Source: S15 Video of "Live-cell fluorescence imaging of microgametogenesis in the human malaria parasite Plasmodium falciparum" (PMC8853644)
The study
The authors develop a live imaging workflow for male gamete formation in P. falciparum, using commercial dyes and a widefield microscope, and also use it to examine the effects of inhibitors.

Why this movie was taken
It belongs to the set on exflagellation, the last stage of male gamete formation, typically from about 15 min after activation. Cultured mature gametocytes (NF54 strain, no inhibitor mentioned) were activated in ookinete medium at room temperature (21°C). SiR-tubulin (magenta) labels microtubules, including axonemes; WGA-488 (green) labels the host erythrocyte membrane and also outlines neighbouring erythrocytes; Vybrant DyeCycle Violet (blue) labels DNA. It is a single merged panel, one optical plane over time (not a projection), taken with a 100x oil objective, so objects can move out of the plane. Frames were acquired with no added delay; the exact frame interval is not given, and no clock or scale bar is visible in the frames supplied. The caption links it to Figs 3C and S1E, but the Fig 3 legend links it to panels A-B.

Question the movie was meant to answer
How do the labelled microtubules, DNA and erythrocyte membranes look and behave over time at this stage?

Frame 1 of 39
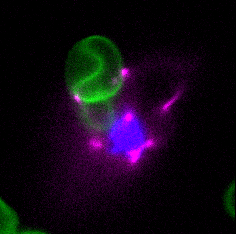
A male gametocyte of *P. falciparum* is being filmed at exflagellation, when it turns into swimming gametes. From other work, activation triggers three rapid rounds of genome replication to about 8N, while up to eight axonemes assemble in the cytoplasm from basal bodies linked to the spindle poles. The parasite also ruptures its vacuole and host erythrocyte membrane. Each axoneme then starts to beat and pulls out through the plasma membrane, ideally carrying one haploid genome. The movie asks how microtubules, DNA and erythrocyte membrane behave during this release.

This parasite has probably egressed already, because no WGA-labelled membrane encloses its DNA. The faint WGA loop beside the DNA may be leftover host membrane, while the strongly labelled, folded cell it joins is probably a neighbouring erythrocyte, although a collapsed host cell can't be excluded. The DNA is still one compact, angular mass, so most of the genome has not been shared out in this plane. SiR-tubulin is concentrated in spots and short bars at the edge of the DNA, against the erythrocyte and as a separate rod well away from the DNA. These are probably axonemes cut by the single optical plane, the rod being one that already extends outside the cell body. Beating can't be judged from one frame.

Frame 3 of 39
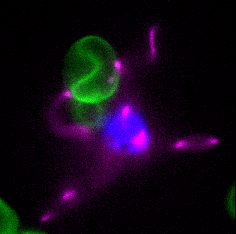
The axonemes are beating: between successive frames the SiR-tubulin segments change place and shape, while the DNA mass stays roughly where it was. That confirms they are motile flagella reaching well beyond the cell body. Segments now lie on several sides of the parasite, so several axonemes have probably emerged, though one wave crossing the plane can appear as two pieces. An arc now links the spot at the erythrocyte's edge back toward the parasite, suggesting that a flagellum is touching or stuck to that cell. The erythrocyte and the WGA loop have shifted sideways together, whereas the DNA moved in a different direction, so any connection between parasite and erythrocyte must be loose. The distant erythrocytes did not move.

At the DNA, one tubulin spot persists while the other tubulin bends into an arc along its border and then shortens to a patch. The spot may be an axoneme's base or a cross-section. The DNA gains a small notch but stays in one piece, and no outlying segment carries detectable DNA, so beating has not yet visibly pulled a genome out.

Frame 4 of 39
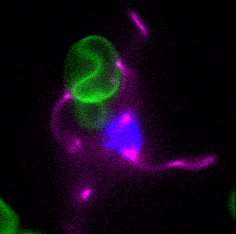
One flagellum can now be followed almost from the parasite's DNA to its far end. It leaves the tubulin patch at the DNA's edge as a faint strand and continues as a shallow wave, where the previous frame showed only two separate spots. Those spots were therefore probably one beating axoneme crossing the focal plane twice. Its wavy shape fits active dynein-driven bending, while the patch at its inner end probably marks where it, perhaps with others, is still anchored to the cell body.

That patch has moved along the DNA's border, and the DNA now narrows toward it and has lost its notch. The beating flagellum may be tugging or turning the nucleus, but a change of focal section could look the same. No DNA is detectable along the strand. Tubulin also lies along both sides of the folded erythrocyte, whose membrane hardly changes, which strengthens the case for flagella touching or sticking to it.

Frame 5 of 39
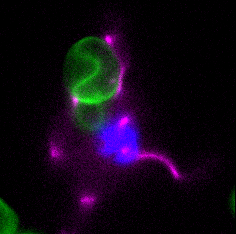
The emerged flagellum has swung from a shallow wave into one strong bend. Its inner part is now sharp right up to the DNA's edge, while its outer part fades as it leaves the focal plane. This fits dynein-driven bending of an axoneme still held by the cell body, since its inner end stays beside the DNA as the rest sweeps.

The DNA has lost its taper and regained a notch, so the earlier narrowing was a reversible flexing, turning or change of section, not a genome being drawn out. The large tubulin patch has shrunk to a spot overlying the DNA, slightly apart from the strand's visible inner end. That weakens my reading of it as this flagellum's anchor; it may partly have been another axoneme crossing the plane. The other spot has moved with the DNA, as an attached structure would.

Tubulin now follows the folded erythrocyte's contour, and the rod beyond it is gone, perhaps because that flagellum swung against the cell. The membrane barely deforms. A weak, compact DNA signal lies on this flagellum between the nucleus and the erythrocyte. It could be a little DNA travelling with the axoneme, but one frame can't establish that, and the strongly bent flagellum carries none detectable.

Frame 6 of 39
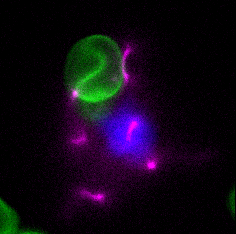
The beating flagella are probably now rocking the whole cell body. The DNA and the folded erythrocyte have shifted the same way while distant erythrocytes stayed put, which supports their being joined. The DNA has also turned rounder, dimmer and blurred and lost its notch, as expected if the nucleus tilted or rose out of the focal plane, so this isn't evidence of genome decondensing or leaving.

The strongly bent flagellum has swung out of plane: only a bright spot remains just off the DNA's edge, with faint haze beyond, probably the axoneme crossing the plane steeply. The spot overlying the DNA has lengthened into a curved bar, so it is more likely an axoneme seen at a new angle than just a basal body.

Beside the erythrocyte, one flagellum now bends away at both ends, which weakens my idea that it was stuck along that side. The spot at the fold moved with the cell, making it the better candidate for attachment. No outlying flagellum shows detectable DNA.

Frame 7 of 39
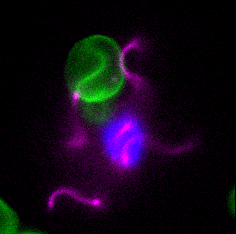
The flagella keep beating while the nucleus swings back into focus. The DNA is again bright, compact and sharp-edged, supporting the idea that its dim, rounded look was a tilt or rise, not decondensing. It moved while the folded erythrocyte hardly did, so any link between them must be flexible, looser than I implied.

Two curved tubulin bars now overlie the DNA, each with a bright end and a fading tail. They are probably separate axonemes running along the nucleus, perhaps still held in the cell body, though spindle microtubules can't be excluded. Away from the cell body, one flagellum shows a longer in-plane wave with a bright end that has barely moved; no connection to the parasite is visible, but it may lie out of plane.

The flagellum against the erythrocyte has bent into a tight arc, yet the membrane beside it keeps its outline, so any push there is too weak to indent the cell. No outlying flagellum carries detectable DNA.

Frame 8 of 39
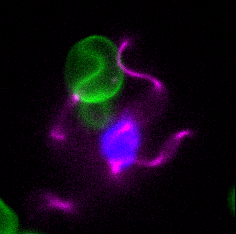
Two flagella now show opposite bends along a single length, the shape expected when dynein activity alternates between sides of an axoneme. The one touching the folded erythrocyte extends from its tight arc into a reverse curve, and haze from its near end turns back toward the parasite, hinting that it is still attached. The other forms an S from the DNA's edge outward. The contacted erythrocyte membrane has shifted slightly inward, consistent with gentle pushing.

At the nucleus, the upper tubulin bar has hardly moved, while the lower one has become a compact patch projecting beyond the DNA's edge. This independent motion supports separate axonemes over a rigid spindle. The DNA tapers toward the patch, probably from flexing or tilt, as before, and none extends past it.

The spot at the erythrocyte's fold persists, joined by a faint strand to a moving patch, which strengthens the case for a stuck flagellum. The distant flagellum has shortened to a blurred bar, so its seemingly steady bright end was not a fixed point.

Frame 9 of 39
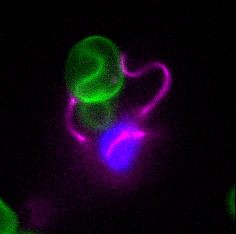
The flagellum touching the folded erythrocyte is probably still anchored in the parasite. It can now be followed from that cell's membrane through a strong reverse bend almost to the DNA, where it fades just short of the edge, confirming the link that last frame's haze only hinted at. Its two opposite bends have deepened, so dynein is still actively bending the axoneme.

On the other side, the strand from the erythrocyte's fold has come into focus as a smooth arc aimed at the parasite. Two flagella thus nearly bridge the parasite and this erythrocyte, and such compliant tethers could explain why the two sometimes move together and sometimes don't. Attachment is still inferred from contact.

Over the DNA, tubulin now forms a long curved bar with a kinked, brighter end reaching the edge, probably one or two overlapping axonemes. The lower patch and the DNA's taper toward it are gone, so that shape change was again reversible. The S-shaped flagellum has left the plane. The distant flagellum is now only a faint blur farther from the parasite; it may have tilted out of focus or be a gamete moving off, and its link to the cell body can't be seen. No emerged flagellum carries detectable DNA.

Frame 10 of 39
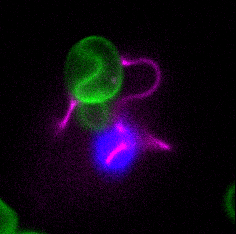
The flagella's contacts with the folded erythrocyte now look more like real adhesion than chance touching. On both sides the contacting end has stayed at almost the same place on the membrane while the rest of the axoneme swung. One flagellum has turned from a double curve into a broad loop, meeting the membrane nearly end-on instead of lying along it. The other has straightened at the fold, with its free stretch now angled away from the parasite, so last frame's near-bridge was only a passing beat position. In other work, exflagellating male gametes bind erythrocytes, so adhesion is plausible here.

The looped flagellum's inner part fades toward a tubulin spot at the DNA's edge, possibly its anchor. A separate bar still lies over the DNA, supporting overlapping axonemes in the earlier kinked bar. A further flagellum has swung into the plane beside the nucleus, perhaps the earlier S-shaped one. The DNA is rounder and slightly shifted but compact, probably rocked again, with none detectable along the emerged flagella.

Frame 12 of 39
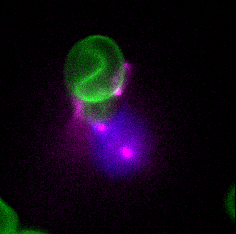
The parasite's nucleus has probably been rocked well out of focus by the beating flagella. Its DNA first softens, then spreads into a broad, dim, egg-shaped glow. This is a stronger version of the earlier reversible tilt, so it isn't evidence of decondensing or genome release.

The broad loop collapsed toward the erythrocyte. Tubulin first forms an arc from that cell's membrane across the faint WGA loop to the DNA's edge, and in the next frame a small, sharper DNA-labelled tip sits at that edge with a tubulin spot on it. The tip may be DNA held to that axoneme, but overlap or tilt could also produce it. Other tubulin then lies along and partly over the erythrocyte's membrane. Its outer contact moved little, further supporting adhesion, while the flagellum at the fold blurred but remained nearby. The membrane barely deformed.

The flagellum beside the nucleus bent sharply downward and briefly lined up with the bar over the DNA. That bar may therefore be the inner part of this emerged flagellum, not a separate axoneme as I suggested. Both then gave way to one bright spot, as expected if an axoneme turned steeply through the plane.

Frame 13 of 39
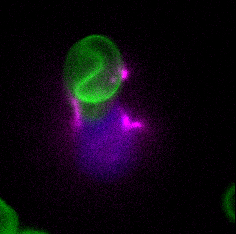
The beating flagella have probably swung the cell body further out of focus and toward the flagellum at the erythrocyte's fold. The DNA is now a dimmer, broader glow centred closer to that side, while the folded erythrocyte shifted only slightly, which again fits a flexible link. The spread still says nothing reliable about decondensing.

The DNA-labelled tip beside the WGA loop is gone, but a similar compact DNA focus now lies across the nucleus, beside a sharply kinked tubulin piece that has replaced the single spot. It could be the same DNA swung over with its axoneme, another piece, or a lobe of the main mass crossing the plane. The kinked tubulin is either one strongly bent axoneme or two crossing.

The flagellum at the fold has sharpened into a nearly straight strand running beside the faint WGA loop toward the DNA's edge. It bridges the two cells again, and may be acting as a tether. On the erythrocyte's other side, the tubulin contact has shifted along the membrane and its second bright spot has vanished. This weakens my case for fixed adhesion there; sliding or intermittent contact is equally likely.

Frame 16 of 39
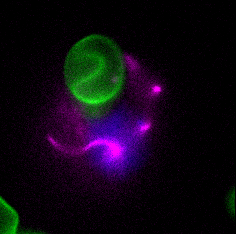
A small piece of DNA may now be associated with one flagellum. The compact DNA focus, sharper than the surrounding glow, persists beside a tubulin spot through these frames, stays paired with it as both move, and ends at the nucleus's outer edge. That persistence makes chance overlap less likely. The focus could be a genome travelling with its axoneme, but a lobe of the main mass crossing the focal plane would look similar, and release isn't shown.

Another flagellum's tubulin, first a short curve over the DNA, lengthens into a double bend from a bright patch on the nucleus to well outside the cell body. It probably swung into the plane rather than grew, its patch being an anchored or steeply tilted part.

The flagellum on the folded erythrocyte's far side keeps an end at the membrane while its free length sweeps outward in a wave, then breaks into haze and a spot as it leaves the plane. That contact creeps along the membrane, favouring sliding or weak adhesion. The strand at the fold dissolves into haze, so any tether there isn't held straight.

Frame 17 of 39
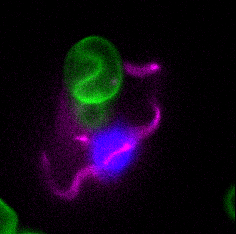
A flagellum emerging from the parasite now probably carries a small amount of DNA. A faint DNA streak lies against the inside of its bend, beyond the nucleus, where the previous frame showed a DNA focus paired with a tubulin spot. The main DNA mass has swung back into focus as a bright, compact body, and the streak appears separate from it, which weakens my alternative that the focus was just a lobe of that mass. It could be a genome travelling with its axoneme, but the signal is weak, its ploidy is unknown, and the flagellum still reaches back to the cell body, so no gamete has been released.

On the opposite side, another flagellum has deepened its double bend. It nearly lines up with a sharp tubulin bar over the DNA, so the two are probably one axoneme, still partly held in the cell body. The flagellum at the erythrocyte swings its free end while its contact stays near the same place, and the membrane barely deforms.

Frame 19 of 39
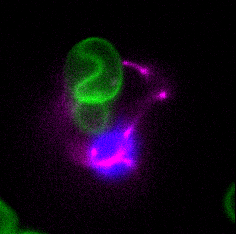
The flagellum bending away from the nucleus and the one touching the folded erythrocyte are probably one long axoneme. It comes into focus as a nearly continuous loop from the DNA's edge toward the spot at the erythrocyte membrane, then breaks into a strand, a spot and haze as its middle leaves the plane. Its far end stays near the same membrane site while the middle sweeps, again favouring adhesion, with the near end held at the parasite.

Only a trace of DNA signal remains on its inner limb when the loop is sharp, near where the earlier streak lay, and none can be detected as the limb then blurs. The earlier cargo is therefore neither confirmed nor ruled out; the main DNA remains one compact mass.

The double-bent flagellum swung away while the bar over the DNA stayed, weakening my view that they were one axoneme. That bar then becomes a branched figure, with separate spots at the DNA's edges, probably several axonemes crossing and still held in the cell body. The WGA loop sharpens into a nearly closed ring between the two cells, suggesting a small membrane vesicle, perhaps a host remnant.

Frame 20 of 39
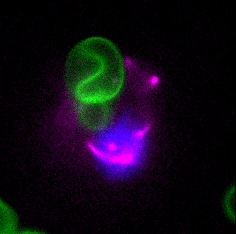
At least one axoneme probably still curves around the nucleus, as unreleased axonemes do in other work on male gametocytes. The branched tubulin over the DNA has resolved into a smooth arc that starts just outside the nucleus's edge and ends in a thick, bright patch. Such quick rearrangement supports several crossing axonemes over a fixed branched spindle, and the patch may be where they overlap or tilt. The arc's thin outer end points into the tubulin haze on the fold side, so it could lead to the flagellum there, but no link is visible.

The DNA has shifted away from that side and blurred, again fitting rocking. The bar at its opposite edge moved with it and now points outward, as the retained inner stretch of a partly emerged flagellum might. The isolated spot moved farther than the DNA, so it may be a different cross-section.

The looped flagellum has mostly left the plane, but haze persists at its erythrocyte contact, still compatible with adhesion. No outlying flagellum carries detectable DNA.

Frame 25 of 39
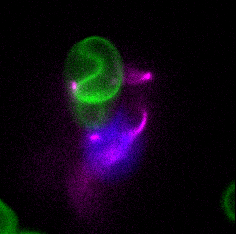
One axoneme is only partly out of the parasite: its inner stretch still lies along the nucleus while its outer stretch beats outside. The arc over the DNA straightened into a bar that, when sharpest, ran unbroken past the DNA's edge into the flagellum looping toward the folded erythrocyte. So the bar is probably this flagellum's own retained part, not a separate axoneme as I lately favoured. In other work axonemes swim out basal body first (PMC8789139), so the retained part would be the trailing end; no marker shows polarity here. The outer end returns to nearly the same membrane site, strengthening adhesion there.

A small DNA focus reappears on this flagellum's curved limb, just beyond the nucleus, in the first two of these frames and faintly in the last. Its recurrence at nearly the same place supports a little DNA attached to the axoneme, but it has not moved steadily outward and its ploidy is unknown.

The current shape resembles one four frames earlier, and intermediate shapes also nearly repeat at that spacing, suggesting a regular dynein-driven beat, although sparse sampling could mimic that period. On the fold side, another flagellum swept freely outward and then left the plane, while tubulin reappeared at the erythrocyte's fold. The DNA became sharp and compact, then blurred again, fitting continued rocking. No gamete has visibly separated.

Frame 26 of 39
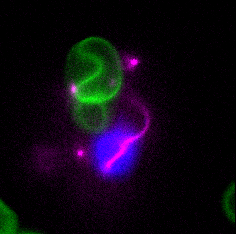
The partly emerged axoneme now shows its inner stretch most clearly: a sharp bar spans the nucleus almost edge to edge and continues unbroken into the flagellum outside, which curves toward the folded erythrocyte. This strengthens the reading that one flagellum beats while its inner, probably trailing, part stays in the cell body. That part is thicker and brighter than the fading outer part, so a second axoneme may lie alongside it, although sharper focus could look the same.

The DNA has returned to a brighter, compact mass, again supporting rocking over decondensing. A small, separate DNA focus sits on the flagellum's curved limb just outside the nucleus, close to where it was before. This fits a little DNA carried by that axoneme, though it has come no farther out.

The tubulin spot on the fold side has moved off the DNA, and the haze beyond it has swung outward, so another flagellum is probably sweeping there. The outer tubulin spot has shifted along and toward the erythrocyte, so I overstated fixed adhesion there; sliding or intermittent contact fits equally well. The spot at the fold stays put and remains the better attachment candidate.

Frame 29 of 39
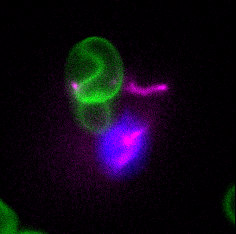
The partly emerged flagellum is still beating against the erythrocyte, and its contact there looks like passing side contact rather than a stuck tip. It first came into the plane as an S-shaped wave that brushed the membrane mid-length, with its end extending beyond, then flattened into a shallow curve whose near end lies just off the membrane. That corrects my reading of its far end as adhered. The faint outer hook seen at first turned back toward the nucleus, so it is probably still joined to the parasite through an out-of-plane stretch, although the link is no longer visible and detachment can't be excluded.

Over the DNA, the single bar curved, faded to a spot and blur, then became a sharp bar with a separate diffuse one below. These may be two axonemes at different depths, or one bent through the plane. The fold-side flagellum is no longer visible, either out of plane or gone, while the spot at the erythrocyte's fold persists. The DNA is blurred and slightly shifted but undivided. No DNA shows along the visible outer flagellum; the inner limb, where the focus lay, is out of plane.

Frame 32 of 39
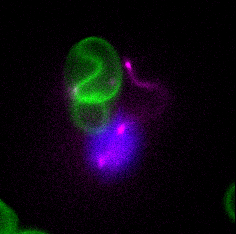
The partly emerged flagellum is still held at the parasite, which argues against the detachment I left open last time. First its inner stretch sharpened into a tubulin tail leaving the DNA's edge and curving outward. A faint loop then ran from that edge around toward a bright spot near the folded erythrocyte, and the outer part now shows as an S-shaped wave ending there. The bright end, probably the free tip, was well clear of the erythrocyte before swinging back beside its membrane. This fits dynein-driven sweeping with intermittent contact, not a tip fixed by adhesion.

Over the DNA, tubulin has separated into spots near opposite edges, probably different axonemes or steeply tilted parts of one. The DNA has blurred and shifted toward the fold side; the WGA loop moved the same way, and the erythrocyte less. The loop may therefore be part of a flexible link between the two cells. The spot at the erythrocyte's fold slid slightly and dimmed, weakening firm attachment there. DNA first extends as a short, weak shoulder along the tail where it leaves the nucleus, but none is detectable farther out along the flagellum.

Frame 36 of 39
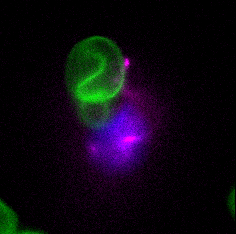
The flagellum is still beating against an inner end held at the parasite, with its bend apparently shifting as the inner stretch pivots. The outer stretch swept from an S into a broad hook, from which a faint limb ran back to a tubulin tail at the DNA's edge, further evidence that both ends belong to one axoneme. That inner stretch then curved along the nucleus and swung from pointing toward the erythrocyte to pointing away from it. The outer part meanwhile shrank to a spot at the membrane as the axoneme left the plane.

The outer end stayed close to the erythrocyte throughout, although a small gap usually remained, so a loose tether is possible again but not shown. Tubulin at the erythrocyte's fold disappeared, so I overrated that site as lasting attachment; loss of focus could also hide it.

The DNA broadened and dimmed while the WGA loop blurred, consistent with rocking. A compact DNA focus briefly stands out of that glow beside the inner stretch, again suggesting a little DNA close to this axoneme, though a lobe of the main mass could look the same. A second, moving tubulin spot over the DNA suggests another retained axoneme. No DNA is detectable farther out, and no gamete has visibly separated.

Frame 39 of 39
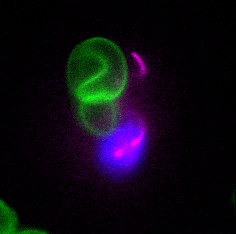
The emerged flagellum ends the movie still beating, with its outer end free to leave the erythrocyte. From a spot at the membrane it unfolded into a long wave, then into an arc standing clear of that cell, and the arc shortened as more of it left the plane. This weakens the loose tether I reopened last time and favours intermittent contact.

At the nucleus, a tubulin spot lengthened into a bar and then a curved tail leaving the DNA's edge, probably this flagellum's retained inner end, although the link is out of plane. A separate bright spot over the DNA suggests another retained axoneme, and passing haze on the fold side suggests a further flagellum sweeping there. Otherwise only this one emerged flagellum is crisp, whereas several were at the start; the others may lie out of plane or have left unseen.

The DNA returned to a brighter, compact mass and the WGA loop sharpened with it, again fitting rocking over decondensing. No DNA is detectable along the visible part of the flagellum. The movie shows vigorous beating with no separation seen; whether release was delayed, failing or outside the plane can't be told.

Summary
Exflagellation turns an activated male gametocyte into motile gametes. From other work, the genome is replicated to about 8N while axonemes assemble in the cytoplasm, then each axoneme swims out basal body first, ideally dragging one haploid genome (PMC8789139). Only frame numbers can be given, because the interval is unknown.

From frame 1 the parasite's DNA has no enclosing WGA-labelled membrane, so it has probably egressed. By frame 3 several SiR-tubulin segments change place and shape, showing beating flagella. Opposite bends in frames 8–9 fit dynein-driven waves. The cell body rocks, probably pulled by the flagella: its DNA blurs strongly in frames 12–16, sharpens in 17, blurs again in 34–37 and recovers by 39. In frames 21–26 one axoneme runs from over the nucleus into an external flagellum, so its inner part is still held. A small DNA focus accompanies tubulin at the nucleus's edge in frames 13–16 and lies on a curved limb just outside it in 17, 21, 22 and 26. The flagellum's outer part repeatedly meets the folded erythrocyte but stands clear by frame 39. Fewer crisp flagella are seen late than early. The main DNA mass stays undivided and no gamete is seen to separate.

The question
The movie answers partly. Microtubules are answered best: axonemes bend and sweep between frames (3–9, 29–39), with similar shapes recurring about every four frames around 16–23, and at least one beats outside while its inner part stays at the cell body (21–26). The main DNA stays one mass, and its blurring is reversible (12–17, 34–39), favouring rocking over decondensing. A small focus recurs close to one emerging axoneme (13–17, 21–26, 34), probably DNA associated with it, but its ploidy is unknown and it does not travel steadily outward. The WGA-labelled folded erythrocyte barely deforms, while a loop beside the parasite persists (1–39); whether it is host remnant is inferred. One plane cannot give flagellum number, exclude DNA elsewhere, or show release. Egress happened earlier, and beat frequency needs the interval.

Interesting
1. One beating flagellum probably has a little DNA near the cell body, while the outer flagella show none. Genome loading may have begun but stalled, or the focus may be a lobe or strand of the main mass. I am confident the signal recurs, but only moderately that it is cargo. Fast volumetric imaging until separation, with basal body and kinetochore markers, would show which end leads and whether a genome follows.

2. The WGA loop lies between parasite and erythrocyte and moves mainly with the erythrocyte, more loosely with the DNA. It may be a resealed host remnant forming a flexible link. I am moderately sure of the association, but unsure of its origin. Filming from before egress with separate host and parasite membrane markers would trace it; micromanipulation would test the link.

3. One flagellum keeps returning to the erythrocyte, yet its contact slides and comes free. Adherence to erythrocytes is known in other work (PMC4441282), but here weak binding or simple confinement nearby would fit; my confidence is low. Comparing contact durations on normal and sialidase-treated erythrocytes, with inert beads as controls, would help distinguish these.

